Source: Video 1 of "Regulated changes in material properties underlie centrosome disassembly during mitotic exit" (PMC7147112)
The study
The authors use FLUCS, a method in which a 1,455-nm infrared laser is scanned rapidly through a living embryo to push on its contents, to probe the pericentriolar material around centrosomes at different stages of the cell cycle.

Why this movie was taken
It is a calibration of the method, with no centrosome measurement. A one-cell C. elegans embryo is filmed in a single grey panel that looks like bright-field, with no fluorescent marker visible; the strain is not stated. For calibration the laser is scanned through the cytoplasm, repeatedly in one direction at 1.5 kHz along a 30 µm path, at three powers (25, 32 and 40 mW). When each power is on, and where the path lies, is not given in the caption. The sample stage is cooled to 17°C. The printed clock runs from 00:00 to 05:02, apparently min:s, about 2 s per frame; playback is 7 frames per second. No scale bar is visible in the two frames seen.

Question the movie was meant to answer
What, if anything, does the cytoplasm do when the laser is scanned, and does this differ between the three laser powers?

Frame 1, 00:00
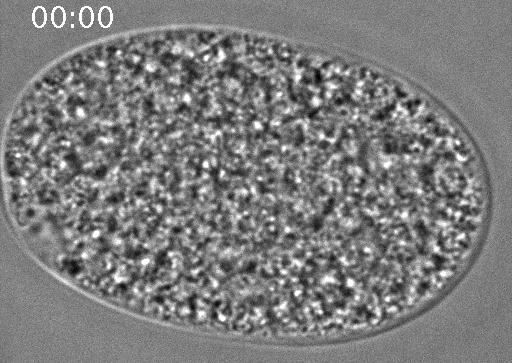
The one-cell embryo is a closed bag of crowded fluid: a rigid eggshell around a plasma membrane and contractile actomyosin cortex, with cytoplasm packed with yolk granules, lipid droplets and other organelles. These organelles scatter or refract light and make the coarse grain here, so with no marker they serve as natural tracers of flow. In other work, this zygote stirs itself during polarization, when cortical flow toward the anterior drives a returning cytoplasmic stream toward the posterior; microtubules and motors also move nuclei and organelles.

The experiment adds an outside push. In FLUCS, a scanned infrared spot warms water locally, and the travelling changes in density and viscosity drive a net flow, without touching the cell. A 30 µm path would span over half of a typical 50 µm embryo, so fluid pushed along it must return elsewhere within the shell.

At 00:00 the cell is undivided, with granules nearly everywhere and no furrow. I cannot make out pronuclei or a spindle, so its cell-cycle stage is uncertain. At one end the cell surface has drawn away from the shell, leaving a clear pocket with a small round body beside it, possibly a polar body. A single frame cannot show whether the cytoplasm is moving or the laser is on.

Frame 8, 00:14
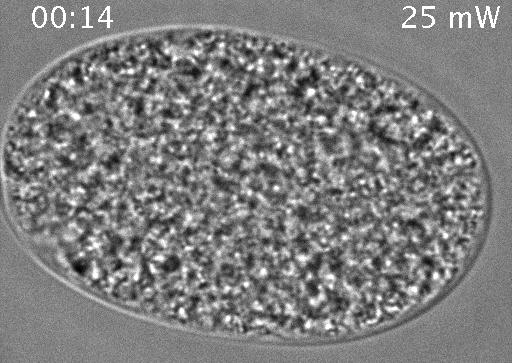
The cytoplasm starts with a slow circulation of its own and is then driven. Until about 00:08, organelles along one flank creep toward the pocket end at about 0.04 µm/s, turn across that end, and those along the other flank creep away at about 0.06 µm/s (taking the embryo as 50 µm long). Cortical actomyosin probably drags the cytoplasm round, although in other work polarization streaming is symmetric about the long axis, with a maximum near 0.1 µm/s (PMC4966953), and this loop is one-sided.

From about 00:10 a faster stream appears along the long axis in the pocket-end half. Its organelles move together away from the pocket end by about 0.4 µm every 2 s, or 0.2 µm/s. The 25 mW label is first shown at 00:14, so laser drive is the likely cause and the label probably lags it by about 4 s. Fine granules exchange neighbours on top of this flow.

At the pocket end, the gap between cell and shell becomes less distinct; cortical relaxation or a small focal change could explain this.

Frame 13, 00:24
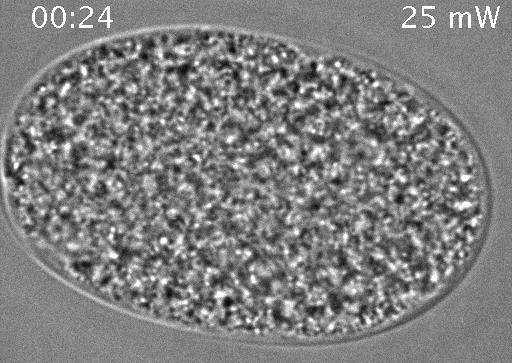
The cytoplasm streams steadily along the long axis at 25 mW. Organelles in the pocket-end half travel away from the pocket end at about 0.2 µm/s, and the push weakens beyond mid-cell. Because the shell is closed, the fluid comes back: organelles along one flank move toward the pocket end at about 0.13 µm/s and swing inward there to rejoin the axial stream. Along the opposite flank the cytoplasm still creeps slowly away from the pocket end, as it did before the drive. The driven flow therefore seems to add to the cell's own circulation, which would explain why the return uses mainly one side. Fine granules also exchange neighbours within the stream, so single ones are hard to follow at 2 s sampling even though the bulk flow is clear.

The cortex changes too: along the return-flow flank, a shallow dent draws the cell surface away from the shell, clear by 00:22 to 00:24. Local actomyosin contraction probably pulls it in, and in other work the zygote's cortex ruffles around polarization. Flow drag on the cortex cannot be excluded, and one dent cannot settle the stage.

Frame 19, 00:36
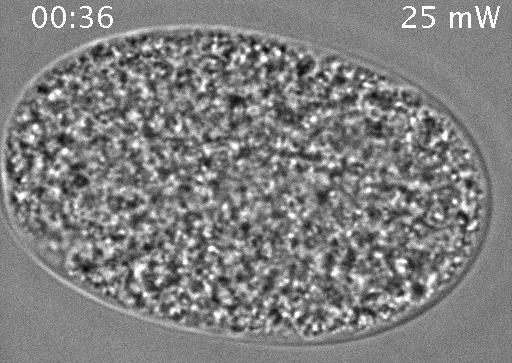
The cytoplasm keeps circulating at 25 mW, though less evenly. Organelles on the long axis still move away from the pocket end at about 0.14 µm/s on average, slowing around 00:24 to 00:28 and recovering afterwards. Those along the dented flank return at about 0.09 µm/s. At the pocket end the return stream turns inward and feeds the axis, so this half of the cell works as a one-sided recirculating loop. The slowing could mean that the fluid path or the focal plane shifted, since many organelles also change neighbours at that time. Short dark streaks lie along the axis mid-cell from about 00:32; granules lined up by shear would look like this, but chance alignment is possible.

The cortex is still deforming. The flank dent persists, and at 00:36 a small notch lies nearly opposite. Ruffling or an early pseudocleavage furrow, which constricts the zygote during polarization in other work, would fit, but this short interval cannot decide between them.

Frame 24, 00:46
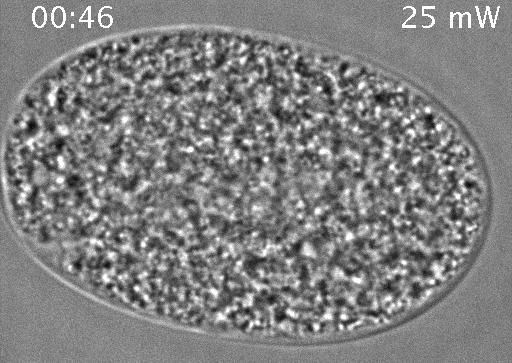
The cytoplasm streams along the axis again at about 0.19 µm/s, 32 s into the 25 mW label. Organelles pass from the pocket-end half into mid-cell, while those along the dented flank carry fluid back at about 0.1 µm/s. On the opposite flank there is almost no net movement, so the slow creep away from the pocket end seen there earlier has died down. The loop is therefore still one-sided. A granule riding the axial stream covers about 2 µm in 10 s, which helps explain why clusters and streaks near mid-cell do not stay recognisable: flow carries them on and neighbours jostle past them.

The cortex relaxes along both flanks: the small notch fades after about 00:40 and the opposite dent becomes shallower, while the gap at the pocket end is clear again from 00:42. Such short-lived dents fit ruffling by local actomyosin contraction better than an advancing furrow.

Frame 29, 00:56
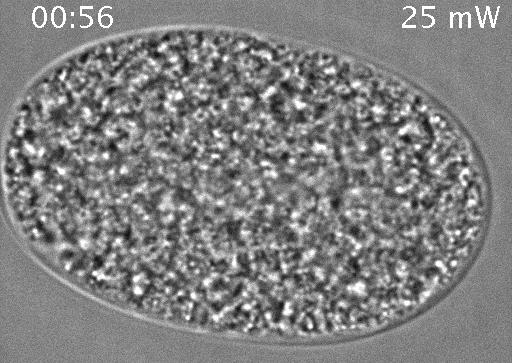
The cytoplasm keeps flowing away from the pocket end along the axis at about 0.18 µm/s, still at 25 mW. The return now divides between the two sides: organelles along the dented flank come back at about 0.07 µm/s, slower than before, and those along the opposite flank have begun to move toward the pocket end too. Return along both sides is what a push along the middle of a closed cell should give. The earlier one-sidedness therefore probably came from the cell's own circulation, which is now weaker.

The central cytoplasm looks softer and poorer in strong granules. At this speed an organelle moves less than 0.4 µm between frames, so flow blur alone should be modest. A nucleus or other yolk-poor region just out of focus would look similar, and the frames do not separate them.

The cortex keeps its shallow flank dent, with no furrow advancing inward.

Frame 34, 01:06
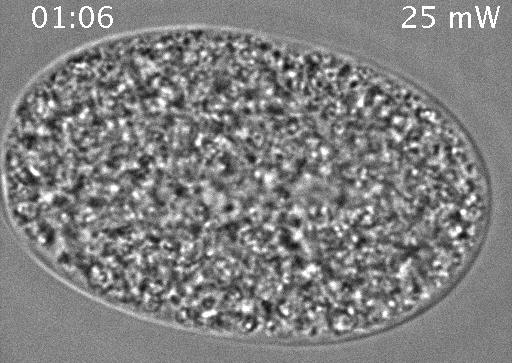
The cytoplasm still streams away from the pocket end along the axis, but more slowly, at about 0.13 µm/s. Return along the dented flank has fallen to about 0.04 µm/s, and the opposite flank shows no consistent movement. The label still reads 25 mW, so a change in nominal power does not explain the decline. Fading of the cell's own circulation could account for part of it on the dented flank. A small change in focal plane relative to the scan path, or material obstructing the axis, could weaken the measured stream as well.

A smoother patch near and just beyond the cell centre stays recognisable from about 01:00 to 01:06. Its persistence while fluid moves through the axis slightly favours something that excludes yolk, such as an out-of-focus nucleus, but it has no clear boundary.

The cortex keeps its shallow dent along one flank, and no furrow advances inward.

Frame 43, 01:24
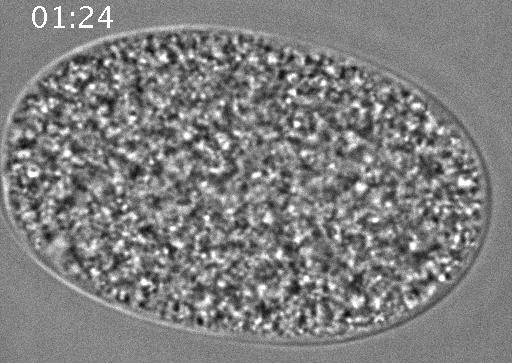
The cytoplasm stops streaming and recoils. The axial flow is still about 0.16 µm/s up to 01:10, then reverses within one 2 s step: organelles on the axis move back toward the pocket end by about 0.3 µm over 6 s, fastest first, while those along the dented flank also reverse. Flow in a viscous fluid should simply stop, so this springback suggests that the crowded cytoplasm, probably with its cytoskeleton, stores some elastic strain. Cooling or a small focal change at laser-off could contribute. The recoil is only a few per cent of the distance travelled, so most of the flow was irreversible.

The 25 mW label stays on until 01:18, but the abrupt reversal suggests that the laser went off at about 01:10, roughly 60 s after flow began. Afterwards the axis creeps back slowly, at 0.05 µm/s or less, to 01:24.

The smooth central patch persists to 01:18 and is weaker by 01:24. The cortex ripples along the dented flank around 01:12 to 01:16 and is smoother by 01:24, with no furrow.

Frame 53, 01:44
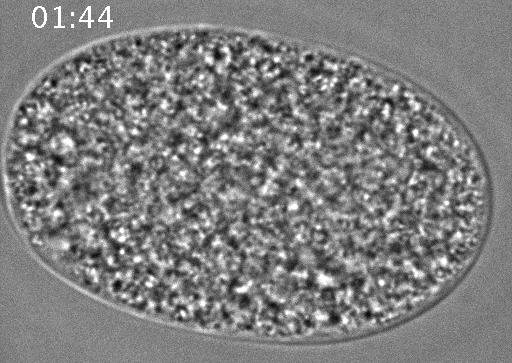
The cytoplasm is at rest apart from local jostling. After the last slow backward creep on the axis fades by about 01:30, organelles there show no net stream, and neither flank carries a return flow. This is the state expected with the laser off, and it contrasts with the circulating flow of the preceding minute. The cell's own loop, present before the drive, is no longer apparent either. Between mid-cell and one flank, recognisable clusters hold their neighbourhoods for several seconds while fine texture changes around them, probably through thermal and motor-driven motion.

The soft central region is much less marked than during the drive. That leaves open whether heating or flow helped to form it or whether a yolk-poor structure moved out of focus.

The cortex along one flank dents again from about 01:34 and stays uneven through 01:44. Ruffling therefore does not need the laser and probably comes from the cell's own actomyosin.

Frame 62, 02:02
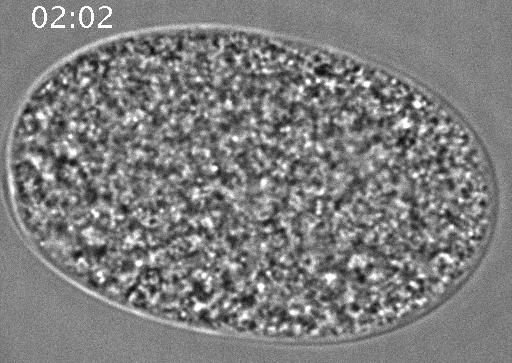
The cytoplasm remains in local, undirected motion with no power label showing, so this is presumably still the undriven baseline before the next drive. Between the centre and one flank, a bright organelle cluster is recognisable from 01:44 to 02:02. It moves only about as far as the eggshell, which shifts slightly as a whole by 02:00, so that movement is probably mount drift rather than streaming. Finer granules around it rearrange within seconds; even so, one deeper granule holds from 01:52 to 01:56. Organelles probably jostle within a crowded, viscous medium while some larger clusters stay put.

If the cell is polarizing, no strong internal stream is visible here to confirm it.

The cortex along the previously dented flank is smoother by 02:02, so the contraction there has probably relaxed again, and no furrow forms. A softer patch with a short oblique dark streak appears off-centre by 02:00 to 02:02. Without laser drive, organelle arrangement or an out-of-focus, yolk-poor structure could explain it; no nucleus is outlined.

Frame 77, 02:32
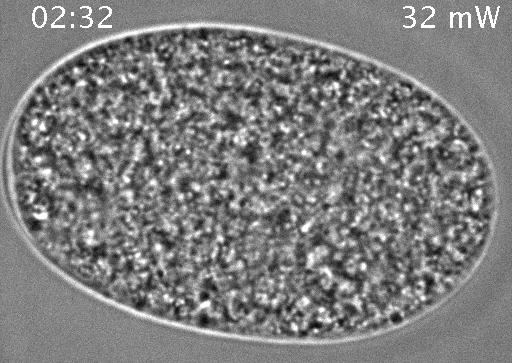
The cytoplasm rests and is then set moving again. From 02:16 to 02:28, after the slow mount drift has ended, organelles on the long axis show no net movement beyond about 0.01 µm/s, and recognisable clusters keep their places while the fine grain jostles. Between 02:28 and 02:30 the axis begins to move away from the pocket end, and by 02:32 it reaches about 0.26 µm/s. Organelles along the dented flank move the opposite way in the same steps, at about 0.1 µm/s. The 32 mW label is first shown at 02:32, so flow starts within a frame or two of it. An immediate push and return from rest, along the same line as in the 25 mW drive, is strong evidence that the laser causes the streaming.

The abrupt turnover of landmarks between 02:14 and 02:16 is a focal shift, because the eggshell outline changes all around at once; it is not a burst of mixing.

The cortex lies smoothly along both flanks, with no furrow.

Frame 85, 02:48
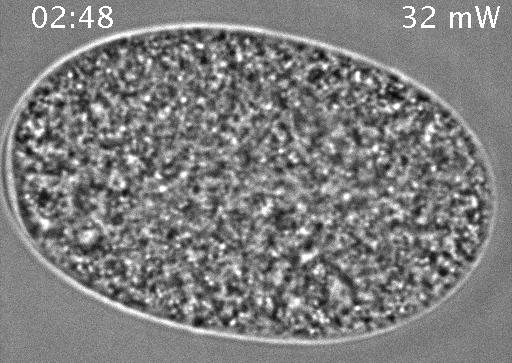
The cytoplasm streams steadily at 32 mW. Organelles on the axis move away from the pocket end at about 0.2 µm/s, fastest in the pocket-end half and slower beyond mid-cell. Both flanks now carry the return: about 0.1 µm/s along the side that dented earlier and about 0.05 µm/s along the other. At the pocket end, fluid turns in from the flank to feed the axis. This two-sided circulation is the form expected when a line of fluid is pushed inside a closed, viscous cell, and it is cleaner than the one-sided loop early in the 25 mW drive, when the cell was also turning by itself. Fine granules still change neighbours while being carried, so the flow mixes as well as transports.

The central cytoplasm does not soften strongly here, so streaming at this speed does not by itself blur the organelles away.

The cortex stays smooth along both flanks with no furrow, so 32 mW has not visibly provoked a contraction.

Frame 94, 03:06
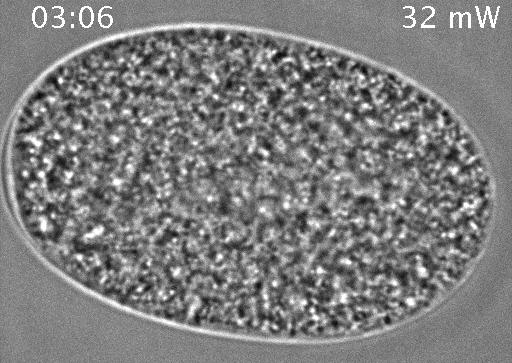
The cytoplasm holds its driven circulation at 32 mW, with organelles on the axis moving away from the pocket end at about 0.21 µm/s. Those along the two flanks return at about 0.08 and 0.04 µm/s. The axial speed has hardly changed in 34 s, so the laser keeps the cytoplasm in a nearly steady flow, as expected when viscous drag balances a constant push. At this speed an organelle crosses about 4 µm of cytoplasm in 18 s. Bright clusters beside a flank near one end can stay nearly still in the same interval because they lie at the edge of the loop; they do not report the motion on the axis.

A softer band along mid-cell becomes clearer toward 03:04 to 03:06. It lies along the stream, so flow may be carrying granule-poor cytoplasm there or bringing it into focus, but a yolk-poor structure out of focus remains possible.

The cortex forms no furrow on either flank.

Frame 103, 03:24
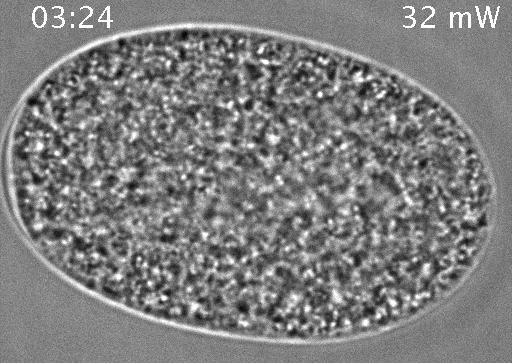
The cytoplasm continues its steady circulation 52 s into the 32 mW label. Organelles on the axis still travel away from the pocket end at about 0.21 µm/s, with return flow of about 0.07 µm/s along the flank that dented earlier and about 0.04 µm/s along the other. There is no clear sign of slowing, so up to this point the cytoplasm has neither stiffened nor thinned enough to change the flow visibly. Organelles that sit close together near a flank still separate over several seconds, probably because shear and jostling spread them apart.

The softer region mid-cell is now more extensive than earlier in the drive. At 03:24 a smooth off-centre patch with an oblique dark streak appears, much like the one at 02:00 to 02:02 in undriven cytoplasm. This recurrence favours a yolk-poor structure or organelle arrangement over laser-driven blur, but no nucleus is outlined.

The cortex stays smooth, with no furrow.

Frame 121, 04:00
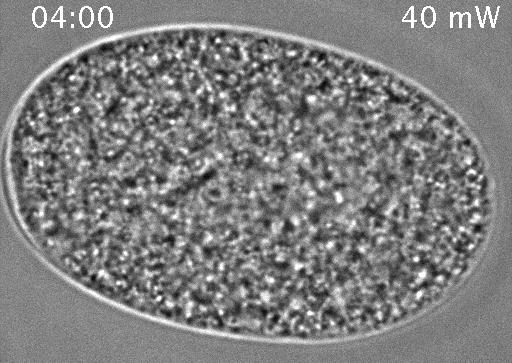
The cytoplasm shows a full stop, a rest and a stronger start. The 32 mW stream runs at about 0.22 µm/s until 03:30, then reverses at once: organelles on the axis spring back toward the pocket end by about 0.4 µm over 8 s, as in the recoil after 25 mW. From 03:38 to 03:48 neither axis nor flanks show net flow, so the pause returns the cytoplasm to rest. The 32 mW label is last shown at 03:32.

With the 40 mW label at 03:50, the axis moves off within one 2 s step at about 0.4 µm/s and holds about 0.35 µm/s to 04:00. Both flanks return toward the pocket end at about 0.11 µm/s. Direction and path match the earlier drives, and the initial stream is clearly faster. Such repeatable stopping and starting ties the flow to the laser; the cell's own streaming would not be expected to switch with it.

At 04:00 a dark oblique streak lies beside the axis near mid-cell; its identity is unclear. The cortex remains smooth and unfurrowed.

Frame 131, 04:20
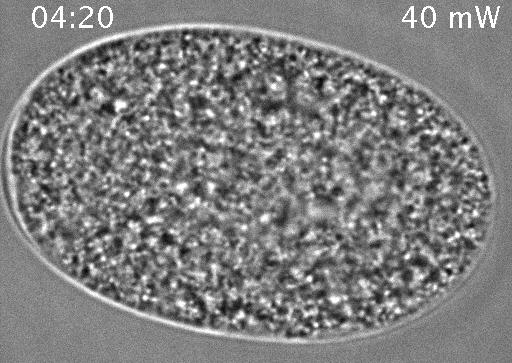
The cytoplasm streams strongly at 40 mW. Organelles on the axis in the pocket-end half move away from the pocket end at about 0.3 µm/s, roughly half as fast again as at 32 mW. Along both flanks they return, at about 0.11 µm/s on the side that dented earlier and about 0.08 µm/s on the other. The bright granule and dark clusters that shift toward the pocket end near one flank belong to this return limb. The axial stream is fastest near the pocket-end side and falls to about 0.12 µm/s beyond mid-cell, where fluid spreads and turns back. Natural polarization streaming reaches only about 0.1 µm/s in other work (PMC4966953), so this flow is faster than the cell would be expected to make alone.

The dark oblique streak beside the axis shifts only slightly from 04:00 to 04:10 while it broadens and fades. It lags the stream, so it probably lies outside the fast plane or is leaving focus. A softer, granule-poor area grows around and beyond the centre. The cortex remains smooth, with no furrow.

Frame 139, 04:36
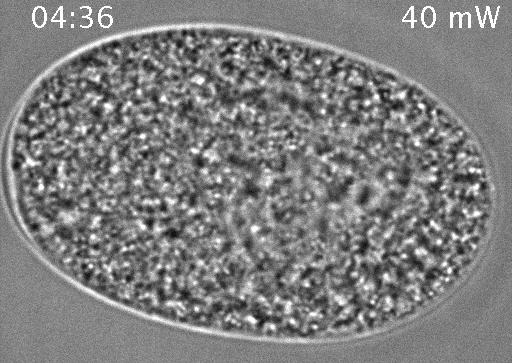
The cytoplasm keeps its driven circulation at 40 mW but is slowing. Organelles on the axis in the pocket-end half move away from the pocket end at about 0.27 µm/s, down from about 0.35 µm/s at the start of this drive. The dark cluster near mid-cell that drifts the same way at about 0.2 µm/s lies farther along, where the stream is weaker. The flanks return at about 0.09 and 0.07 µm/s, so both limbs of the loop are present together. Nominal power is unchanged, so the slowing could come from a change in focal plane, from cytoplasm or a structure that resists flow on the axis, or from a change in the cytoplasm itself; the movie does not separate these.

The granule-poor area beyond the centre is now prominent. A dark granule within it drifts away from the pocket end by about 1 µm over this interval, slower than the axial stream, as expected near the far end of the path where fluid diverges. The cortex remains unfurrowed.

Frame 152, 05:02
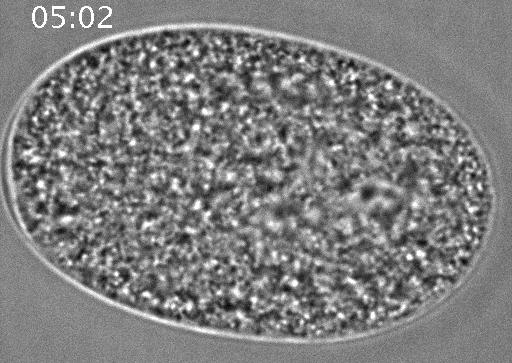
The cytoplasm's third drive ends as the first two did, with a stop and recoil. Organelles on the axis still move away from the pocket end at about 0.22 µm/s from 04:36 to 04:46, then slow to about 0.11 µm/s in the last step before 04:50. The return remains traceable along both flanks, at about 0.09 and 0.05 µm/s. The 40 mW label is last shown at 04:50. Within about 2 s the flow has stopped, and the axis then moves back toward the pocket end by about 0.5 µm through 05:02, most of it by 04:56. Viscosity dominates inertia at this scale, so nothing should coast; the springback again suggests some stored elastic strain, though cooling or a focal change could add to it.

A dark granule in the granule-poor area moves only about 0.4 µm from 04:36 to 04:48 and then stays put; it lies beyond the fast part of the stream. The granule-poor area persists after the stop, so it is not simply flow blur. The cortex remains unfurrowed.

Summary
The one-cell embryo is a closed shell of viscous, organelle-packed cytoplasm beneath a contractile cortex. The cytoplasm streams during each of three laser drives and rests between them. Before the first drive it turns slowly by itself, at about 0.05 µm/s (speeds assume a 50 µm embryo). From about 00:10 to 01:10 (25 mW), 02:29 to 03:30 (32 mW) and 03:50 to 04:50 (40 mW), organelles on the long axis move away from the end with the pocket, and organelles along the flanks return toward it. Early in the 25 mW drive the return follows mainly one flank, because the push adds to the cell's own circulation; later it uses both. Flow starts and stops within about 2 s, and after each stop the axis springs back by about 0.3 to 0.5 µm. The 25 mW label lags the flow, by about 4 s at the start and 8 s at the end; the others match within about 3 s.

Early on, one flank of the cortex dents and relaxes repeatedly, including with the laser off, so its own actomyosin probably drives this. The cell neither furrows nor divides.

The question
Yes: the cytoplasm is pushed into a circulating stream at all three powers, and the stream is faster at higher power. Mean axial speed over each drive is about 0.17 µm/s at 25 mW, 0.20 µm/s at 32 mW and 0.28 µm/s at 40 mW, roughly proportional to power; over the first 10 s it is about 0.20, 0.21 and 0.34 µm/s. At rest from 02:16 to 02:28 and from 03:36 to 03:48 it is about 0.01 µm/s or less. Three starts from near rest, three prompt stops, and one path and direction make the laser the cause. Natural polarization streaming reaches only about 0.1 µm/s in other work (PMC4966953).

The dependence on power rests on one embryo and one run per power in rising order, and the 25 mW run includes the cell's own circulation. Repeats in random order would be needed for a calibration curve. The scan path is not drawn, so its position is inferred from the flow.

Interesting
1. The cytoplasm recoils after every drive (from 01:10, 03:30 and 04:50), by only a few per cent of the distance it travelled. It may store elastic strain in its cytoskeleton or crowded organelles. Confidence is high for the recoil, moderate for elasticity, because cooling or a focal shift at laser-off could contribute. Faster imaging, drive in the opposite direction, and embryos with microtubules or actin depolymerized would test it.

2. The 40 mW stream slows from about 0.35 to 0.18 µm/s within a minute, whereas the 32 mW stream does not. A yolk-poor region beyond the centre becomes prominent over the same time and persists after the stop. It could be a pronucleus or aster, partly pushed along or resisting flow; in this study's labelled prometaphase embryo the nucleus also looks smooth in transmitted light. Confidence is high for the slowing and low for its cause, because focus may also change. Histone and tubulin markers in a z-stack would identify the structure.

3. The cytoplasm's own slow circulation (00:00 to 00:08) is absent from about 01:30, and the cortex that dented from 00:22 and again from 01:34 is smooth later. Both could mark the end of polarization flows and ruffling. Confidence is moderate for the change, low for the stage, because the drive itself may have disturbed the circulation. Labelled myosin (NMY-2) and PAR-2, with unheated controls, would test it.

